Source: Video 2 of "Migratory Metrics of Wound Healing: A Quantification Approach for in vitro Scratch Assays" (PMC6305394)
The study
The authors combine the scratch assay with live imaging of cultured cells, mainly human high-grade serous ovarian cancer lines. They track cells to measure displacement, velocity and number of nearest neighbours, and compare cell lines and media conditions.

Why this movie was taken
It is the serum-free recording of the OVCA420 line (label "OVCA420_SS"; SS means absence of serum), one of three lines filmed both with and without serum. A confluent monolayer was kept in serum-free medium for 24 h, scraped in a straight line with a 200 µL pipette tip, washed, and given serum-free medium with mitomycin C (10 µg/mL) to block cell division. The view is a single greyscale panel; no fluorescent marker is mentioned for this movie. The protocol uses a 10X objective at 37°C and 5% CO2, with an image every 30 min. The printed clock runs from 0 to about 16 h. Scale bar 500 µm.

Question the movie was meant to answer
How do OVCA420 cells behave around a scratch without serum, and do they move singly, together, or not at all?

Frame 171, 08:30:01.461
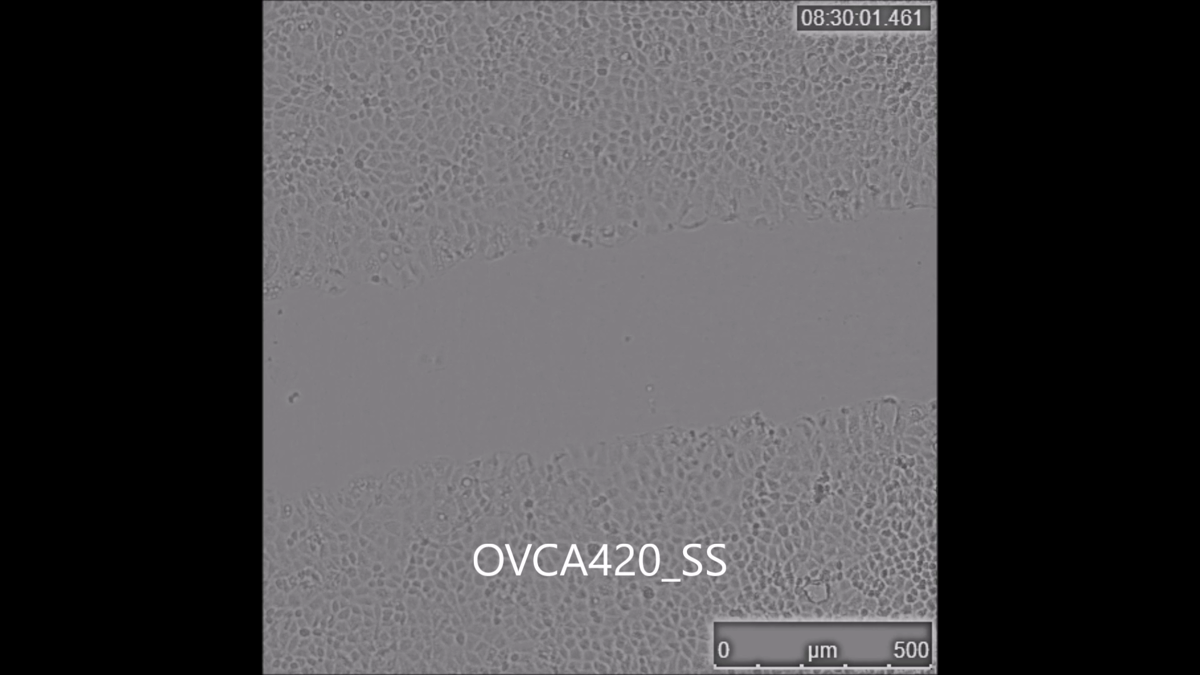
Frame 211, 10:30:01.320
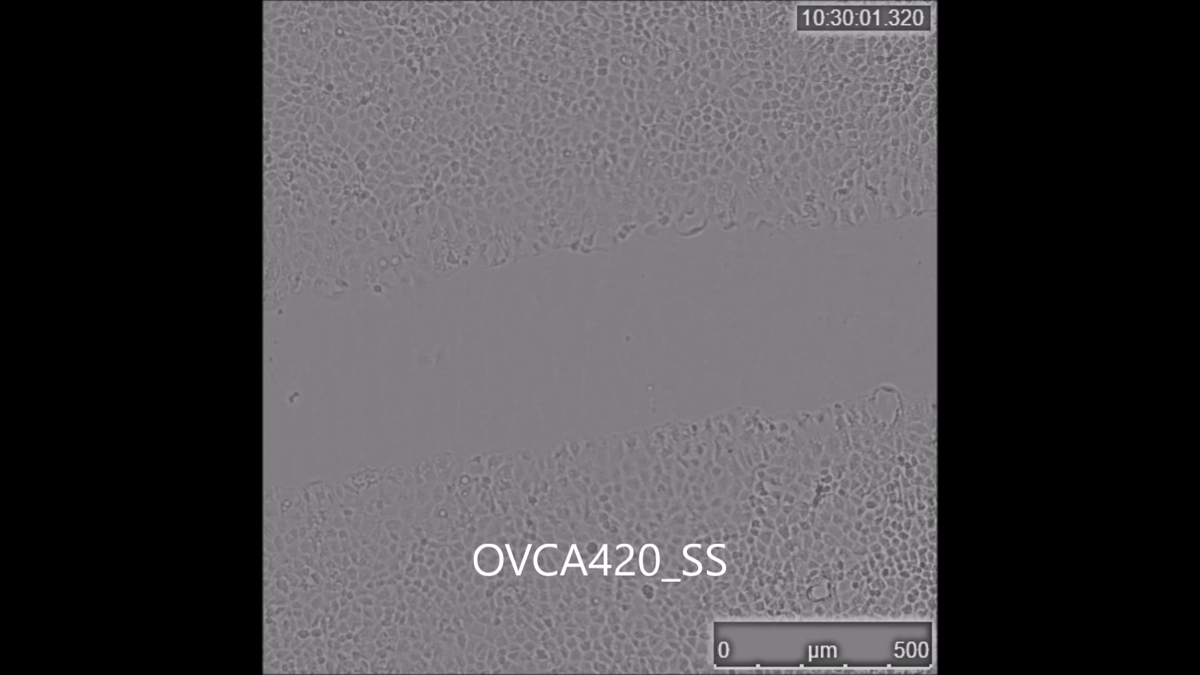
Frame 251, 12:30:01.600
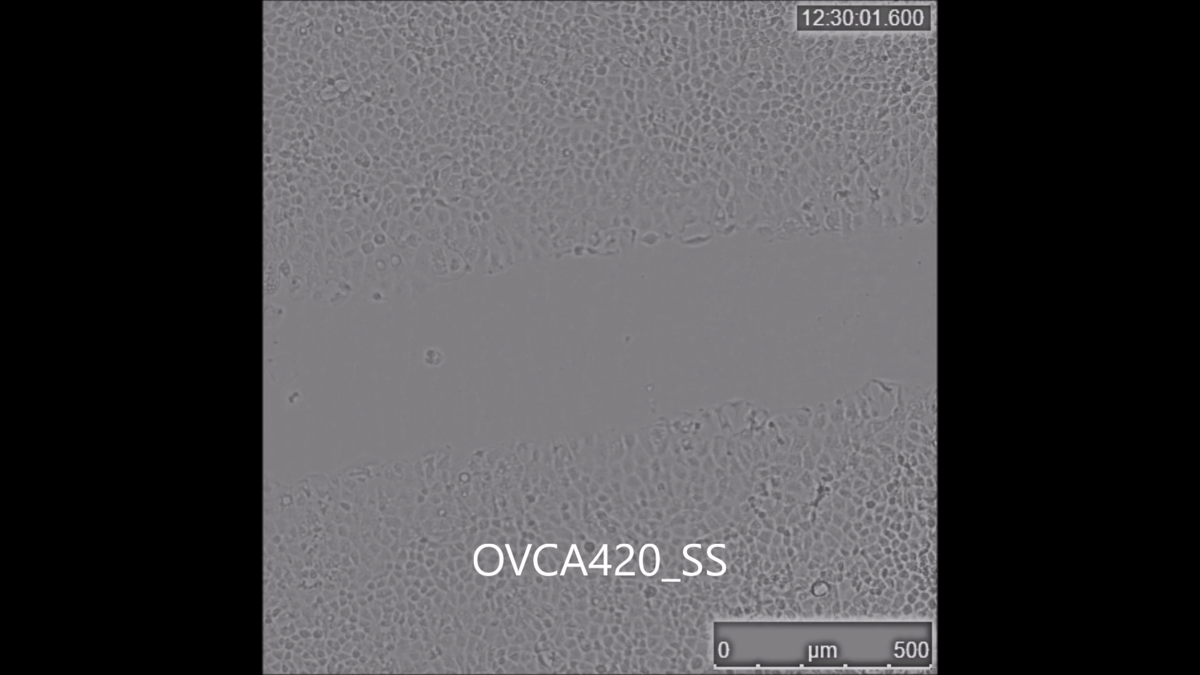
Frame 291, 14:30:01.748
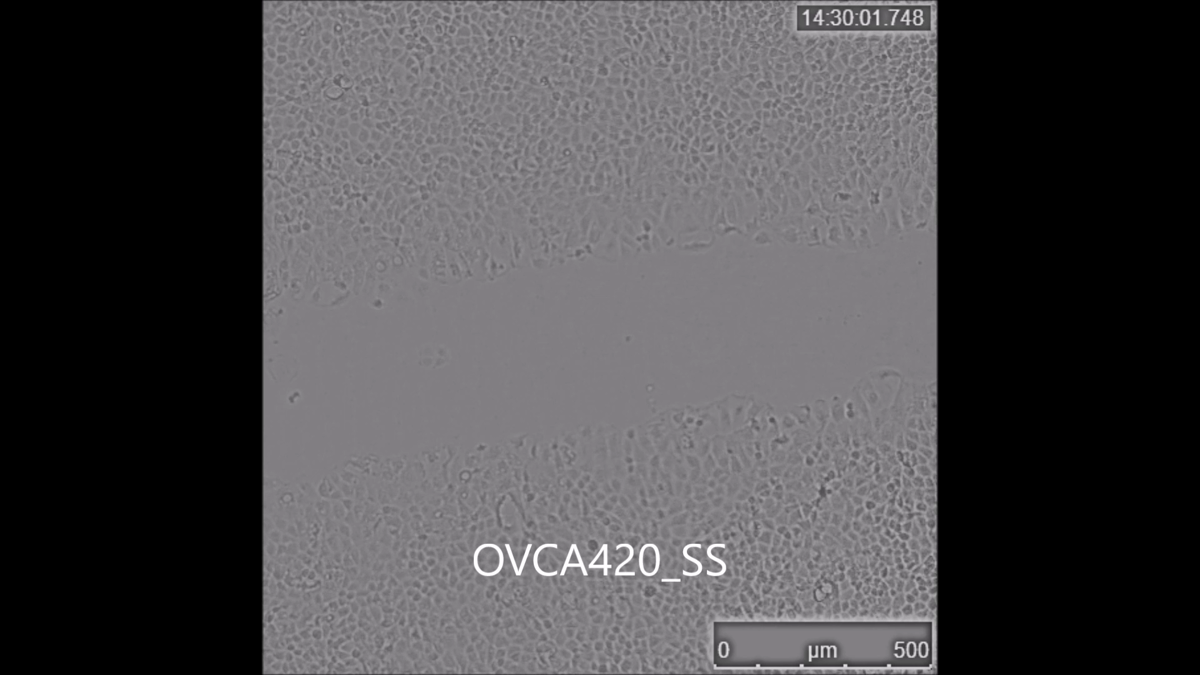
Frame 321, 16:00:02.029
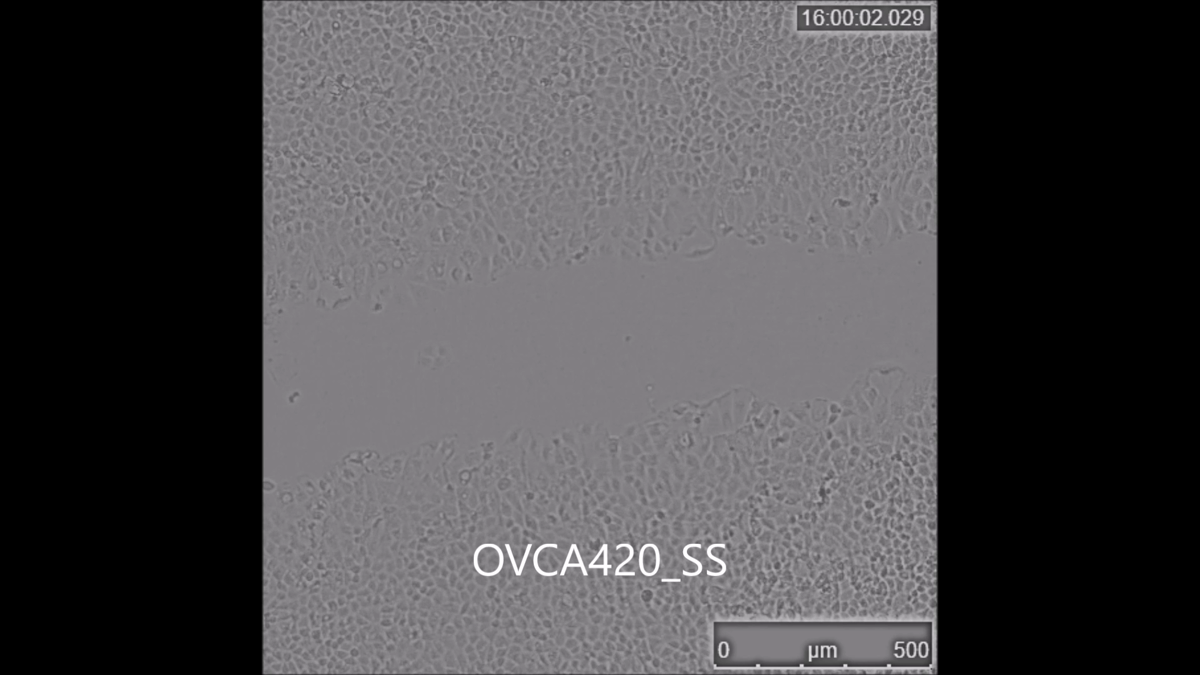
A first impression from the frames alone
An isolated pair of mitomycin-treated, starved cells divides almost in step about 12 h after wounding. Seen: two faint flat cells stay at one spot from time zero. One rounds at 11:30 and splits at 12:00, the other is two-lobed by 12:30, and a four-cell cross is present at 13:00. No neighbours confuse the reading, so this is clean evidence that the division block is incomplete. Inference: the close timing suggests sister cells, or a shared restart of the cycle after scraping removed contact inhibition. That the divisions come so late argues against cells that were already in G2 when the drug was added. The island keeps adhering and dividing but does not travel, so for these cells free space and loss of neighbours do not trigger single-cell migration.

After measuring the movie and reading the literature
Isolated cell pair divides despite division-blocking drug
Two cancer cells stranded in the bare scratch each divided about 12 hours in, 30-60 minutes apart and without moving away, but cells in the surrounding sheet were dividing too, so the film mainly shows that the division block was leaky.

What could not be tested comes first. There is one OVCA420 island, no nuclear marker, no view before time zero, no check of drug exposure and no usable no-drug rate. Cause and sisterhood are therefore inference.

The sequence itself is right. In a serum-starved sheet, scratched and given mitomycin C to stop division, two cells sat in the gap about 180-215 µm from either edge at 12 h. One rounds at 11.5 h and is a doublet at 12.0 h; its partner is two-lobed at 12.5 h; four cells form a cross at 13.0 h and remain four at 16 h. Island contrast more than doubles at 11.5 h while the background stays steady. The group shifts about 7 µm net while the sheet edges advance about 100 µm. One detail was wrong: at time zero the pair was compact and then spread, so it was either newly divided or re-spreading after the wash.

The inference that the block is incomplete holds, but the island is not needed for it. In the sheet, 20 of 27 preselected strips are clear divisions, as are 19 of 96 in a shuffled, semi-blind set, from 2 to 14 h and up to 458 µm from the gap. In A4_SS, also labelled with mitomycin, about 16 of 20 strips show a round cell splitting. I could not score the other two mitomycin-labelled films. Whether the drug was weak, or these cells had passed S phase, is untested. The source paper tells users to exclude proliferating cells and deletes their tracks, without counting them.

The lag of 0.5-1 h fits sisters or shared phase: sister cycle times in leukaemia cells differ by a mean of 2.3 h (PMC6303304), and one adjacent margin pair here divides about 1 h apart. Small OVCAR3 islands showed no in-step division.

Restart after loss of contact is neither shown nor excluded. My unblinded picks put 10 of 12 late but 2 of 8 early divisions near the gap (p=0.019), which favours it. The semi-blind set gave 6 of 10 and 3 of 9 (p=0.37), and deep crowded cells divide late too. Late timing does not exclude G2 cells, since DNA damage can hold cells there for hours (established knowledge).

The boldest reading, newborn sisters completing a 12 h cycle under a crosslinker, rests on one pair and an unseen birth. Automated detectors failed on visible cases, so I claim no rate. The message is modest: closure in OVCA420_SS and A4_SS cannot be assumed free of division.

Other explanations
1. Restart of the cycle by loss of contact (about 15%). For: in the unblinded set, 10 of 12 late divisions (after 8 h) but 2 of 8 early ones lay within about 137 µm of the gap (p=0.019). Against: in the semi-blind, area-stratified set this was 6 of 10 late and 3 of 9 early (p=0.37), and deep cells also divide late (348 µm at 9.5 h, 397 µm at 13 h). Transient dark objects in general were near the gap in 51 of 101 late and 43 of 99 early candidates. The test is small, post hoc and not decisive; neither shown nor excluded.
2. Cells past S phase when the drug was added, delayed in G2 (a sub-mechanism of the leaky block, about 40%). DNA damage can delay G2 exit (established knowledge), so late timing alone does not exclude it. Cycle phase was not measured.
3. Drug inactive, too weak or omitted in these wells (sub-mechanism, about 45%). For: abundant A4_SS mitoses. Against: methods and legends state 10 µg/mL.
4. Fragmentation, overlap or apoptosis (under 5%): four similar lobes re-spread for 3 h. Nuclei are unseen, so abnormal daughters are not excluded.
5. Focus, splice or compression artefact (under 2%): steady background, continuous sequence.

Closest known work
PMC6303304 (opened), the nearest: leukaemia cells in micro-trenches; sister cycle times correlate at r=0.85, mean difference 2.3 h. Same: near-synchronous sisters. Differs: suspension cells, known lineage, no mitomycin. What is left as new is only one example in a mitomycin-labelled scratch film.
PMC9822260 (opened): interdivision-time correlations including sisters and cancer cells; a modelling study.
PMC4174518 (opened): 30-min imaging of Caco-2 wounds with mitomycin C, treated as a cell cycle inhibitor; the passages read do not describe an escaping pair.
PMC2747574 (abstract only): lineage analysis of which phases escape topotecan.
PMC3751242 (abstract only): ovarian cancer cell doubling about 27 h.

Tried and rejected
Wound-linked late division: looked significant in my unblinded picks (p=0.019) but not in the semi-blind stratified set (p=0.37), so not claimed. My first statement that sheet divisions run evenly through the film rests on incomplete detection: the unblinded set had none between 6.5 and 8.5 h, while the semi-blind set had three at 6.5-7.5 h and six at 12-14 h; no time trend is claimed.
Automatic counts failed: the transient-blob ranking put the island 214th; a telophase template mixed divisions with static dark cells and ranked the island's mitosis (11.5 h) at position 52; a stricter detector found only 5 events in the main movie and 5 false ones in OVCA420-TGFb. Its zeros and its A4 SS-versus-serum numbers are not evidence. Unblinded sheet strips rejected or unsure: 7 of 27.
Four mitomycin searches returned no paper on mitoses escaping mitomycin C in scratch films; the search is narrow.

